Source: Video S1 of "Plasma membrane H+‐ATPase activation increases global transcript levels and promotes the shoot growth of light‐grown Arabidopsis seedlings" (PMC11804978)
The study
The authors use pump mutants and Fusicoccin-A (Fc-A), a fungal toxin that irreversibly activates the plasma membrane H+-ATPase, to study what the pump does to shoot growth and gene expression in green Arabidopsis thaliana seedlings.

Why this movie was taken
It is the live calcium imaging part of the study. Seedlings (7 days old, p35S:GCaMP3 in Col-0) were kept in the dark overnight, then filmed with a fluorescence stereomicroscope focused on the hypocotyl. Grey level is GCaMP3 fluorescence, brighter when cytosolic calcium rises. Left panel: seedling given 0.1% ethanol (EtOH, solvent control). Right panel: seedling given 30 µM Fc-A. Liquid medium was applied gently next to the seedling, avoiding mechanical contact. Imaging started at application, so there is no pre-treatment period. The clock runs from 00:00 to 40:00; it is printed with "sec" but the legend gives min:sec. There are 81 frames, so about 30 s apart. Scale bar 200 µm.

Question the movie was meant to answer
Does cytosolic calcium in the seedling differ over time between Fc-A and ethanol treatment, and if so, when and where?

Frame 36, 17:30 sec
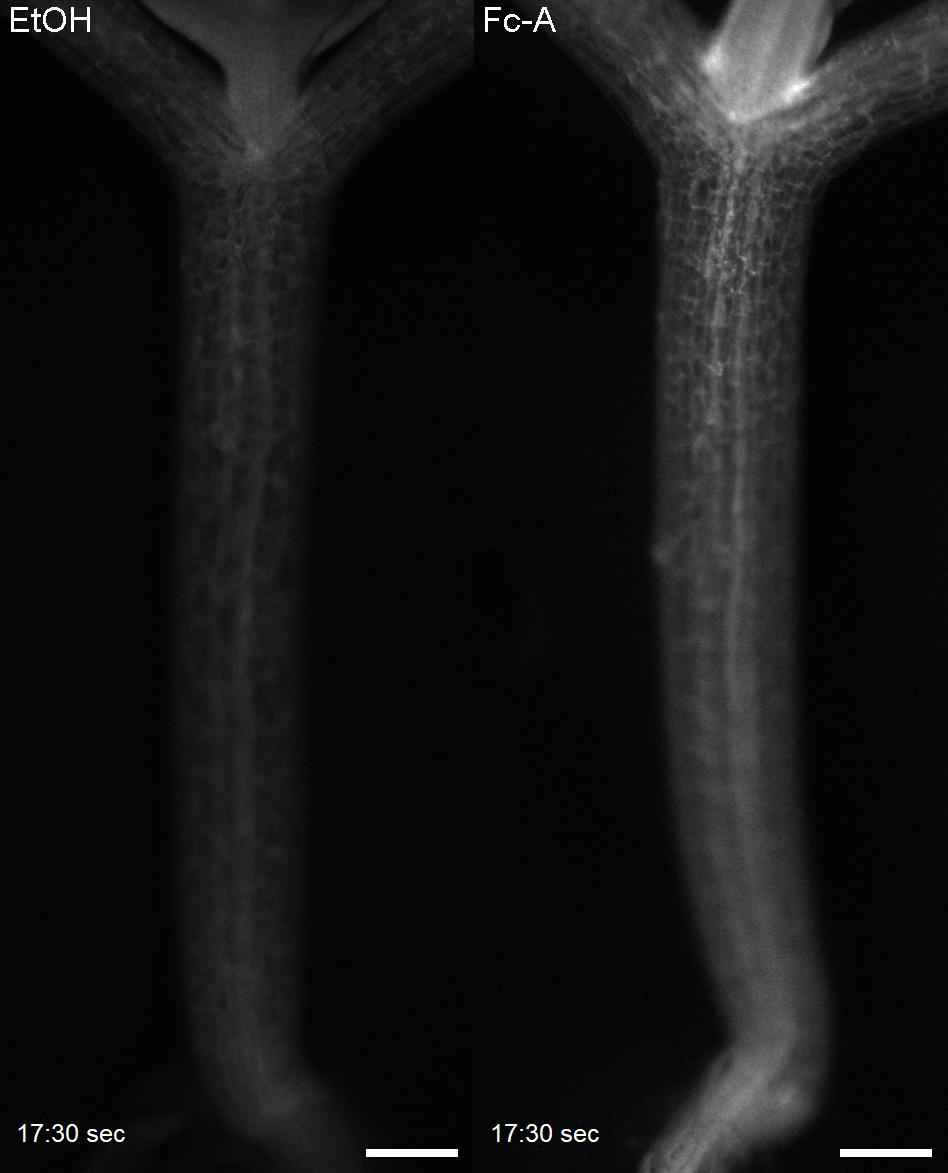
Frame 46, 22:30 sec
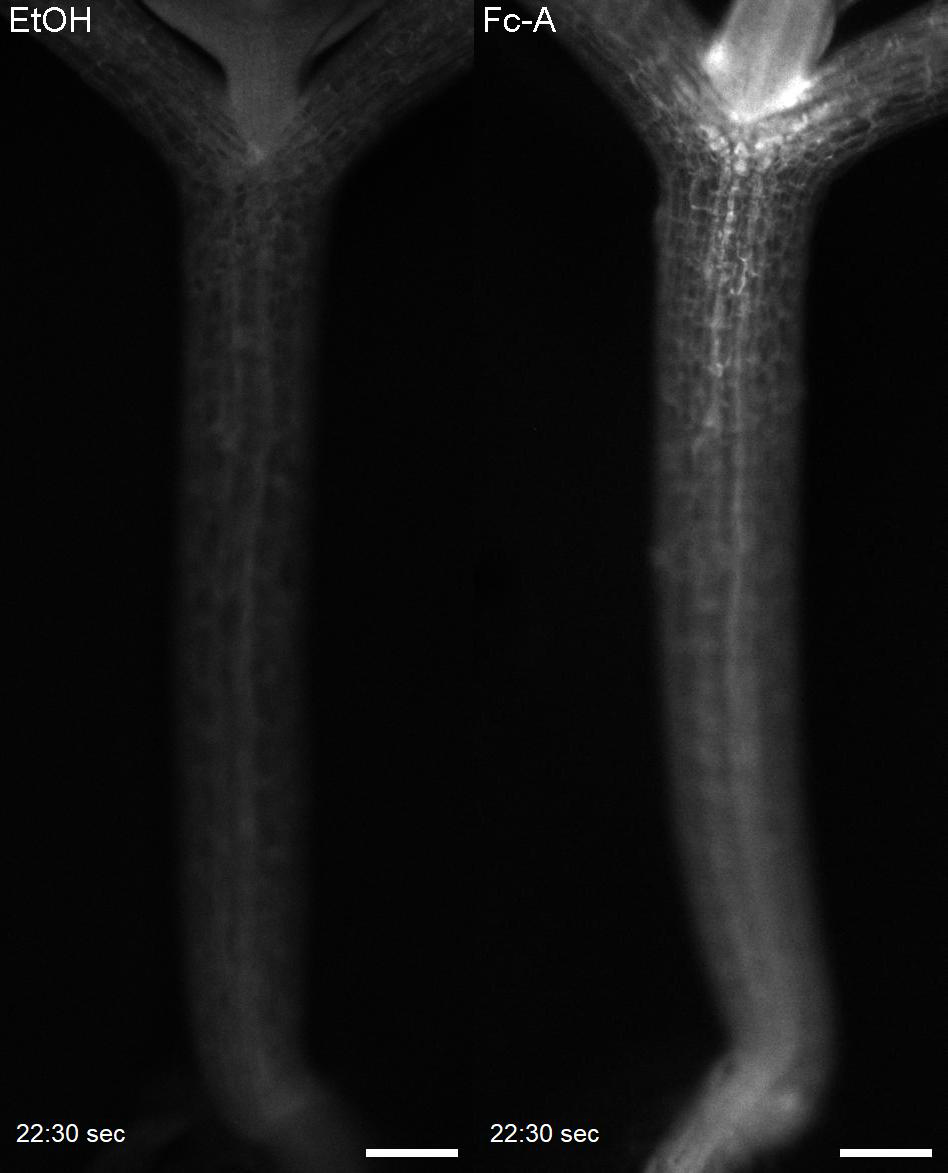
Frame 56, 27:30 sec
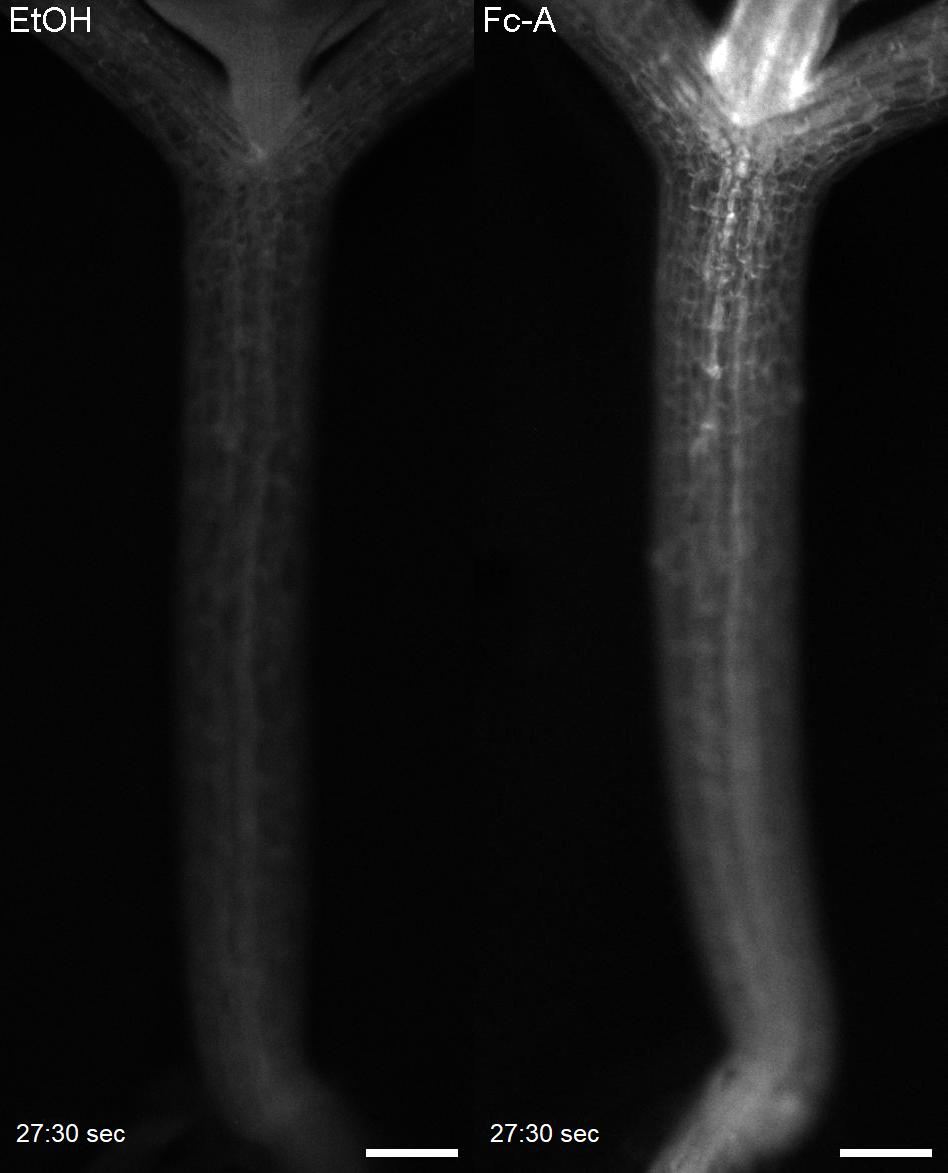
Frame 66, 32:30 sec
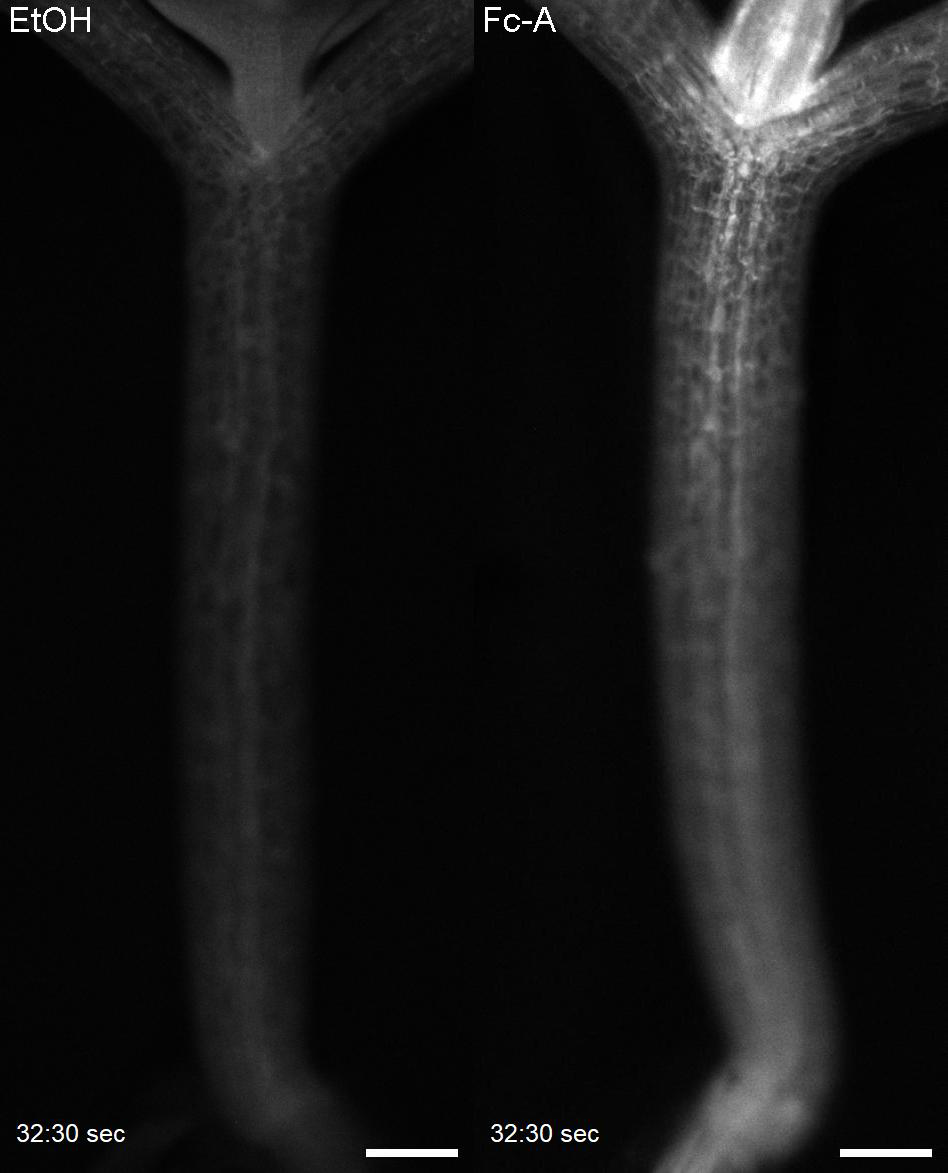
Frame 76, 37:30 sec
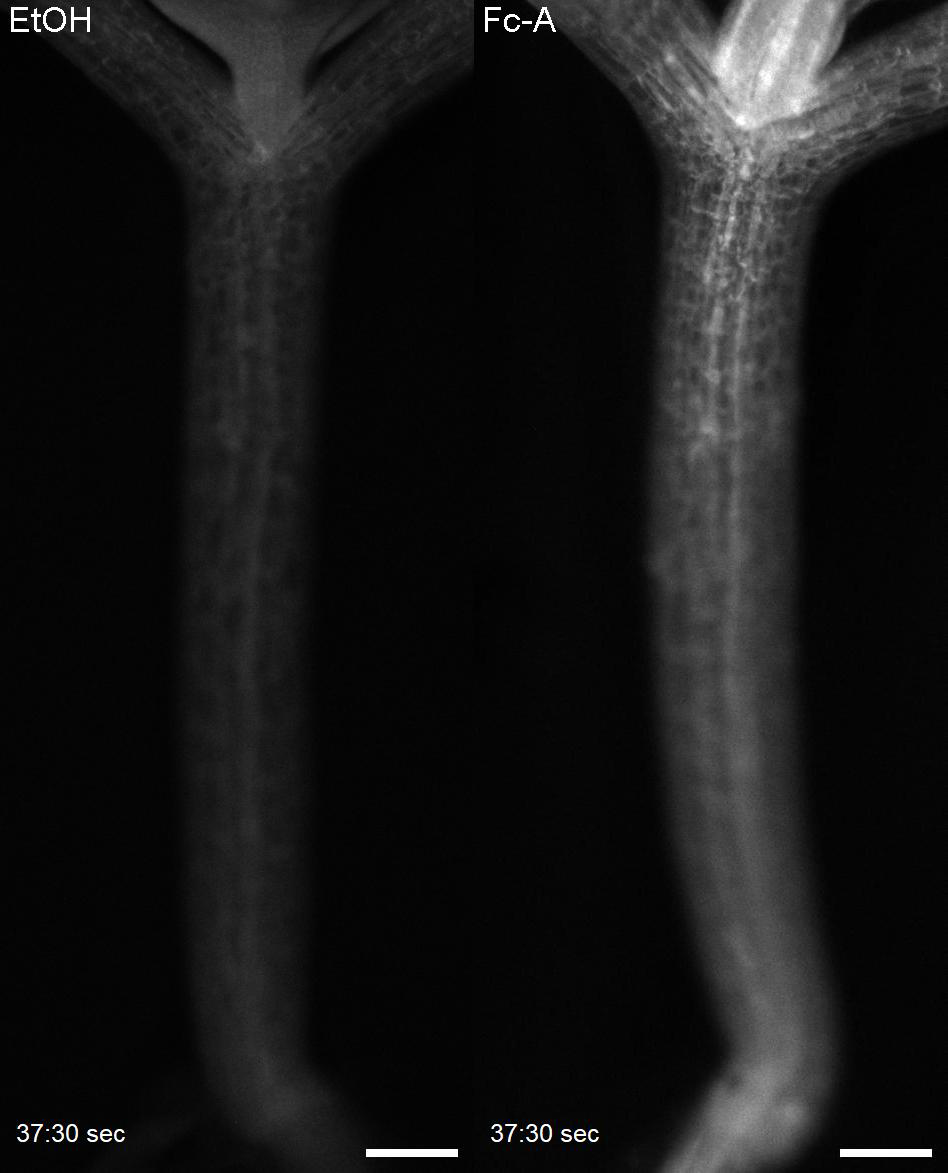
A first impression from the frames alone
Fc-A hypocotyl keeps gaining calcium signal after the control has levelled off, graded from shoot to root. Seen: both hypocotyls brighten early. After about 15:00 the ethanol hypocotyl is nearly flat, while the Fc-A hypocotyl goes on rising, to about 90% above its start near the shoot, 55% in the middle and 32% in the lower third. The rise starts later toward the base. Known: a locked-on H+-ATPase hyperpolarises the membrane and strengthens the inward pull on calcium. Inference: the delay of over ten minutes and the shoot-to-root gradient could come from slow toxin entry, more pumps or permissive channels near the shoot, or a signal from the apex. A slow cytosolic pH change acting on GCaMP3 could mimic this component, and each treatment is one seedling.

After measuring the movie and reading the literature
Toxin keeps calcium signal rising; gradient isn't toxin-specific
In one filmed pair, a seedling stem given a proton-pump-activating toxin keeps getting brighter in a calcium sensor after the solvent-treated stem levels off, which the paper already reports, while a shoot-to-root grading of the brightening is present in the solvent control as well.

When the proton pump is locked on by fusicoccin, does calcium in the green hypocotyl keep climbing, and does the climb spread from shoot to root? The first part holds; the second is not shown to be a toxin effect. What is missing comes first: there is one seedling per treatment, and no pH control, calcium-insensitive control or replicate spatial trace, so mechanism is untested.

I tracked eight segments per hypocotyl with local background removed. Between 15 and 39 minutes all eight Fc-A segments gained 22 to 44%, while ethanol segments changed by -1 to +11%. Clipped pixels all lie above the measured rows. Movement and defocus occur in both seedlings, and the upper Fc-A segment, where the effect is largest, stays sharpest.

The reader's figures of 90, 55 and 32% are about right. But the ethanol stem is graded too, 63-66% near the shoot and 21-24% near the base, and Fc-A is 1.15 to 1.55 times ethanol in every segment. The similarity survives removing a simple slope (r=0.92), and the Fc-A gradient is steeper or shallower than ethanol's depending on baseline. I infer shared tissue or preparation properties scaled up by the toxin. Against this, the late-only gain is graded in Fc-A alone, with a rebound at the base, so a toxin-specific pattern remains possible.

The later basal start is striking as threshold crossings, 4 to 17.5 minutes against 5.5 to 6.5 in ethanol. Yet a scaled top trace plus an early sag needs no delay in six of seven lower segments, and the same test recovers injected delays of 2 to 10 minutes. Without the sag, lags of 2-3 minutes appear in the lower stem but fit worse. The basal segment, which moves and blurs, keeps an 8.5-minute lag. A signal travelling along the whole organ is unlikely.

The late divergence is the paper's own result: Figure 5C plots it for the upper hypocotyl of 6-7 seedlings, and the text puts separation near 20 minutes. The supplement text adds no calcium experiment beyond this movie. The paper plots no profile along the organ.

Fusicoccin acidifies the medium of maize coleoptiles after about 3 minutes, so divergence after 15 minutes suggests an indirect step; that is a cross-species inference. A pH effect on the sensor is not excluded, although fusicoccin lowered cytosolic pH in ABA-treated guard cells.

Deciding test: position-resolved traces from the authors' replicate seedlings in both treatments, with a calcium-insensitive GFP line.

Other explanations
Toxin-specific graded response (pump or channel abundance, apical signal), 25%. For: late-only gain is graded in Fc-A and not in ethanol. Against: total profile shared; basal rebound; one seedling.
Travelling signal or slow toxin entry along the whole organ, 7%. For: threshold times stagger; the basal segment prefers 8.5 min lag, and no-sag fits give 2-3 min in segments 5-7. Against: those no-sag fits are worse; with sag, 6 of 7 lower segments need no lag. Whether the sag is optical or biological is untested.
Cytosolic pH acting on GCaMP3 as main cause of the late rise, 20%. For: the paper expects higher cytosolic pH; GFP-based sensors brighten with alkalinity (established knowledge). Against: fusicoccin lowered cytosolic pH in ABA-treated Vicia guard cells, another cell type; a 1986 maize title seen only in a reference list says acidification. Not tested here.
Focus or movement as main cause of the late divergence, under 10%: drift occurs in both seedlings and the largest effect is where focus is best. It may cause the early basal dip.
Saturation or stray light: excluded for the measured segments.

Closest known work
Nearest: PMC11804978 (source, opened): same late rise and plateau. Left as new: only the position-resolved profile, which is shared with the control.
PMC8125996 (opened): fusicoccin in maize coleoptile; growth and medium pH respond after a 3-min lag, lasting hyperpolarisation; no calcium imaging in passages read.
PMC4543891 (opened): fusicoccin, auxin and calcium supply in maize; cites auxin-induced cytosolic calcium rises.
PMC5432956 (opened): fusicoccin lowers cytosolic pH in ABA-treated guard cells.
PMC11548685 (opened): external acid induces calcium signals in shoot and root, aequorin; different stimulus.
PMC7503278 (opened): GCaMP3 in root cell types; no fusicoccin in passages read.
PMC8470340 (opened): fusicoccin review; hyperpolarisation; no calcium passage found.

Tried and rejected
Clipping or halo as cause. Travelling delay: lag fits, with injected-lag positive control; survives only for the basal segment. Half-rise times: too coarse alone. Lag of fast fluctuations: correlations 0.3-0.5 jumping from 0 to 2.5-3 min in Fc-A, and -1 to -2 min in ethanol; uninformative. Vascular-only rise: dim and bright pixels gain alike (top Fc-A 1.57 and 1.45). Root brightness was measured in fixed windows and rises, which would speak against 'weakest toward the root', but the root moves, so it was not used. First script failed at a print statement; rerun in a check.

